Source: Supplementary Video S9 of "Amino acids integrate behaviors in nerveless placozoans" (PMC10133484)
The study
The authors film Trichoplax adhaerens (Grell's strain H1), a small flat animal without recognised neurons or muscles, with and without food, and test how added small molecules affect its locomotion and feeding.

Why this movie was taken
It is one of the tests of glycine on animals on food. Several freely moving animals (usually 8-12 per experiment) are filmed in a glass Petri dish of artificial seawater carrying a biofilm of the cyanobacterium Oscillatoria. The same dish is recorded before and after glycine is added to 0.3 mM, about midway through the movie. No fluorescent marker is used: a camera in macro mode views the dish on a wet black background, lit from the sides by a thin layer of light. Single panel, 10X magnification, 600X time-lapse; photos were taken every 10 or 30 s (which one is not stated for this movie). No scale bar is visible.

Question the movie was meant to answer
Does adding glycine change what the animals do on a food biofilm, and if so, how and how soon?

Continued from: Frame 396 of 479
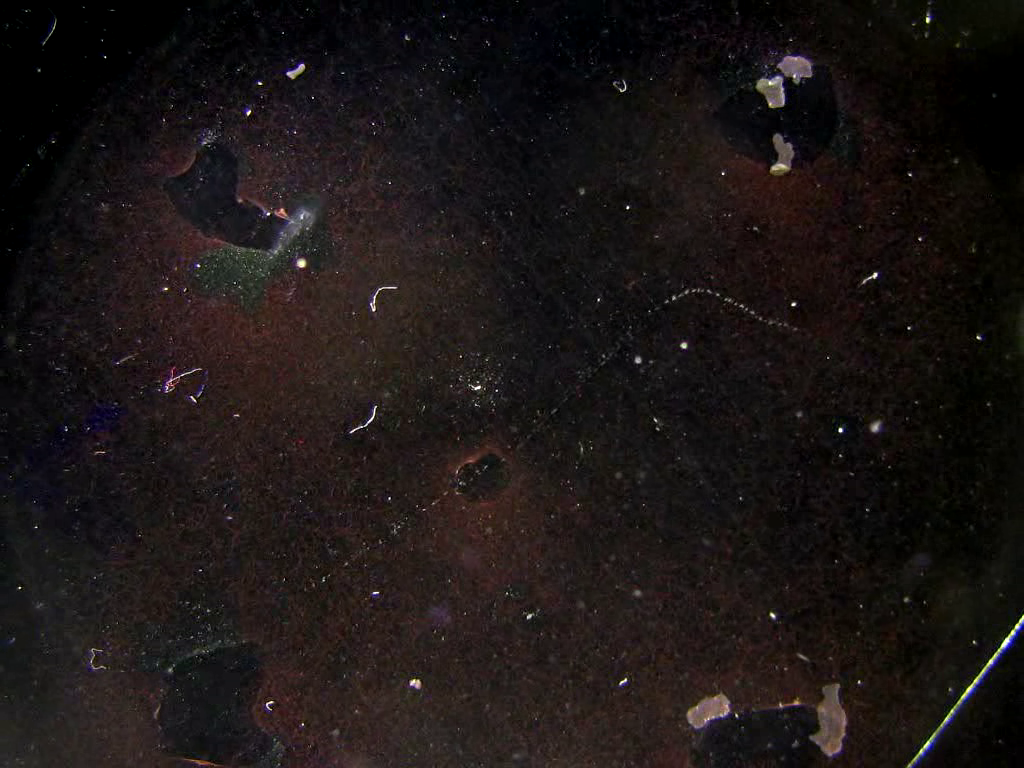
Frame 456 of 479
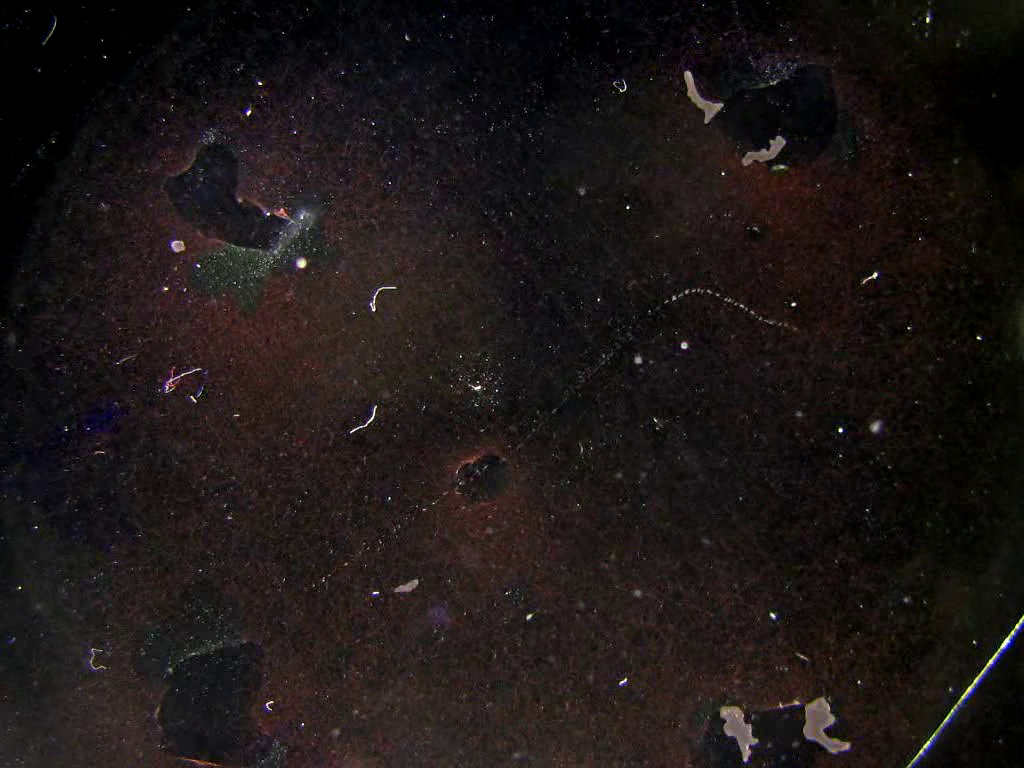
The animals still alternate between holding, folding and gliding in calm water 158-218 frames after glycine was mixed in, so no late shared response has emerged. The animal at the far gap's lower edge draws in, lets go and crosses bare glass. The bright fleck it had covered stays at the edge; the fleck was there from the start of the movie, before any animal reached it, but has changed colour since, probably because its pigment was lysed out. The animal then makes a full circuit: over the gap's left rim, through the film below, up the right side and back onto bare glass beside the fleck. Remaining food or secreted cues could favour that return, but following the gap's edge would give the same path.

Its neighbour contracts to a bright knot for about twenty frames and reopens by frame 436. The long-stationary central animal also unfolds, and glides several body lengths, so its lingering contraction had not disabled its cilia. The small newcomer crosses the original feeding gap without expanding. The two at the lower-right gap stay, alternately drawing in and spreading ragged margins over the edge without colouring strongly; that rhythm resembles the baseline feeding cycle, so weak feeding is possible.

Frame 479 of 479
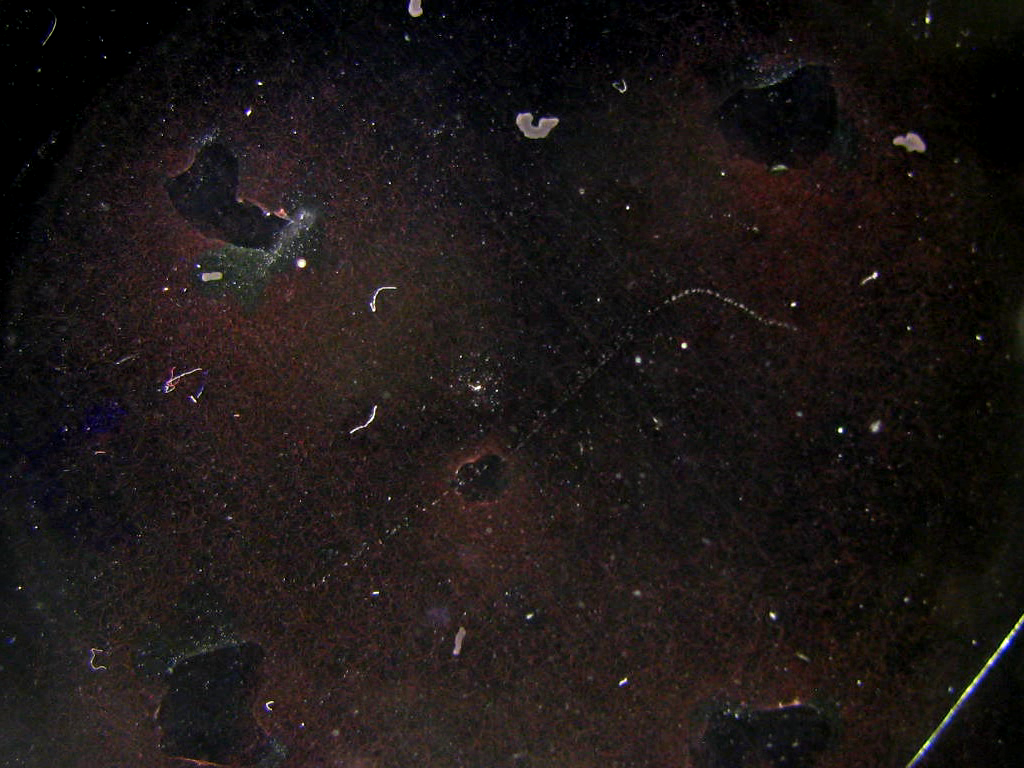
All four edge-holding animals leave their gaps in calm water, 218-241 frames after glycine was mixed in, so ciliary transport remains intact. The two at the lower-right gap draw their ragged margins into strips and leave view by frame 471. The film they uncover at the gap's corners has changed colour, like that beneath the baseline feeders, so they had probably been lysing *Oscillatoria* there in glycine although neither coloured strongly. At the far gap, one animal folds briefly, reopens and glides away over film. The other passes the bright edge fleck without rounding up or settling. Local food depletion could explain these departures, but a chance overlap or slow shared cue is possible.

The small newcomer creeps onto the old feeding patch and stays small, the small central animal glides as a strip, and another enters at the dish margin.

Overall, the animals show a partial, mostly reversible contraction about 6-16 intervals after glycine, interrupting one pair's feeding, then recover gliding. Feeding also returns, but strongly tinted feeders become rare after about frame 300. One dish without a seawater-only addition cannot separate glycine from delayed irritation by stirring, nor later glycine from depleted film.

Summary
*Trichoplax* feeds outside its body. Known work assigns gliding to lower cilia, algal lysis to lipophil secretion and shape change to contractile cells; none is resolved here. Through frames 1-236, about twelve animals alternated between gliding and feeding: they stopped, rounded up, spread, and gained pigment probably released from *Oscillatoria*. The best-followed pair then spread and drew in about every 25 frames, most tinted when drawn in, and left altered film behind.

The label appears at 232-234, and swirling particles place mixing at 237-241. Through frame 243 the pair spread on schedule. Over 244-247, three resting animals folded into compact bodies; over 247-253 the feeding pair contracted early and unusually deeply, then separated. Both were gliding by 264, leaving a fading pigment plume, while another glider settled at a far gap. Two folded bodies vanished at 267 in a second disturbance. Strongly pigmented feeding recurred until about 300, then became rare, although film at the lower-right gap was altered by animals that held there until about 460. Gliding continued to 479. With 10 or 30 s intervals, post-mixing recording lasted about 40 or 120 minutes.

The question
Partly. Beginning about 6 intervals after mixing, three animals folded within a few frames of each other, and the feeding pair's contraction followed at 10-16 intervals; that is roughly 1-8 minutes overall. One flanking animal and the pair had been spreading until then, and the pair shrank about a third beyond its usual drawn-in size, so this stands out from baseline. It was partial, and reversible in the pair and the lower-left animal: one animal kept gliding and then settled at food, and the pair resumed gliding by 264. A total block of feeding is excluded, since lysis went on at 270-300 and film was altered later. A lasting reduction is possible: strongly tinted animals averaged about 1.4-2.7 per frame at 60-230 and 2.1 at 269-300, but no more than about 0.5 after 337. Fewer animals in view and used film could also explain that. In the same study's glycine test on clean glass at this dose, no clustered folding follows the addition, so glycine alone may not be enough; food or stirring may matter. The second disturbance and the lack of a seawater-only addition prevent firm attribution.

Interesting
First, feeding looks rhythmic: spread, draw in, repeat, about every 25 frames (112-240), with tint highest when small. Contraction may gather lysate against the lower epithelium. I am confident in the rhythm, less in its purpose. Dye placed beneath a feeder and imaged through several cycles would test it.

Second, feeders may trap digestion products beneath themselves. When the pair withdrew, pigment streamed away while altered film stayed (251-264; residue persists at 479). I am fairly confident that loose pigment was uncovered, but not of its identity. Spectral imaging could distinguish lysate retention from uptake.

Third, folded animals may lose their hold: two compact bodies vanished at 267, each replaced by a wisp, while flat ones stayed and one compact body held. Whether they were lifted whole or torn is unknown; confidence is low. Calibrated flow over flat and folded animals, filmed from the side, would test it.

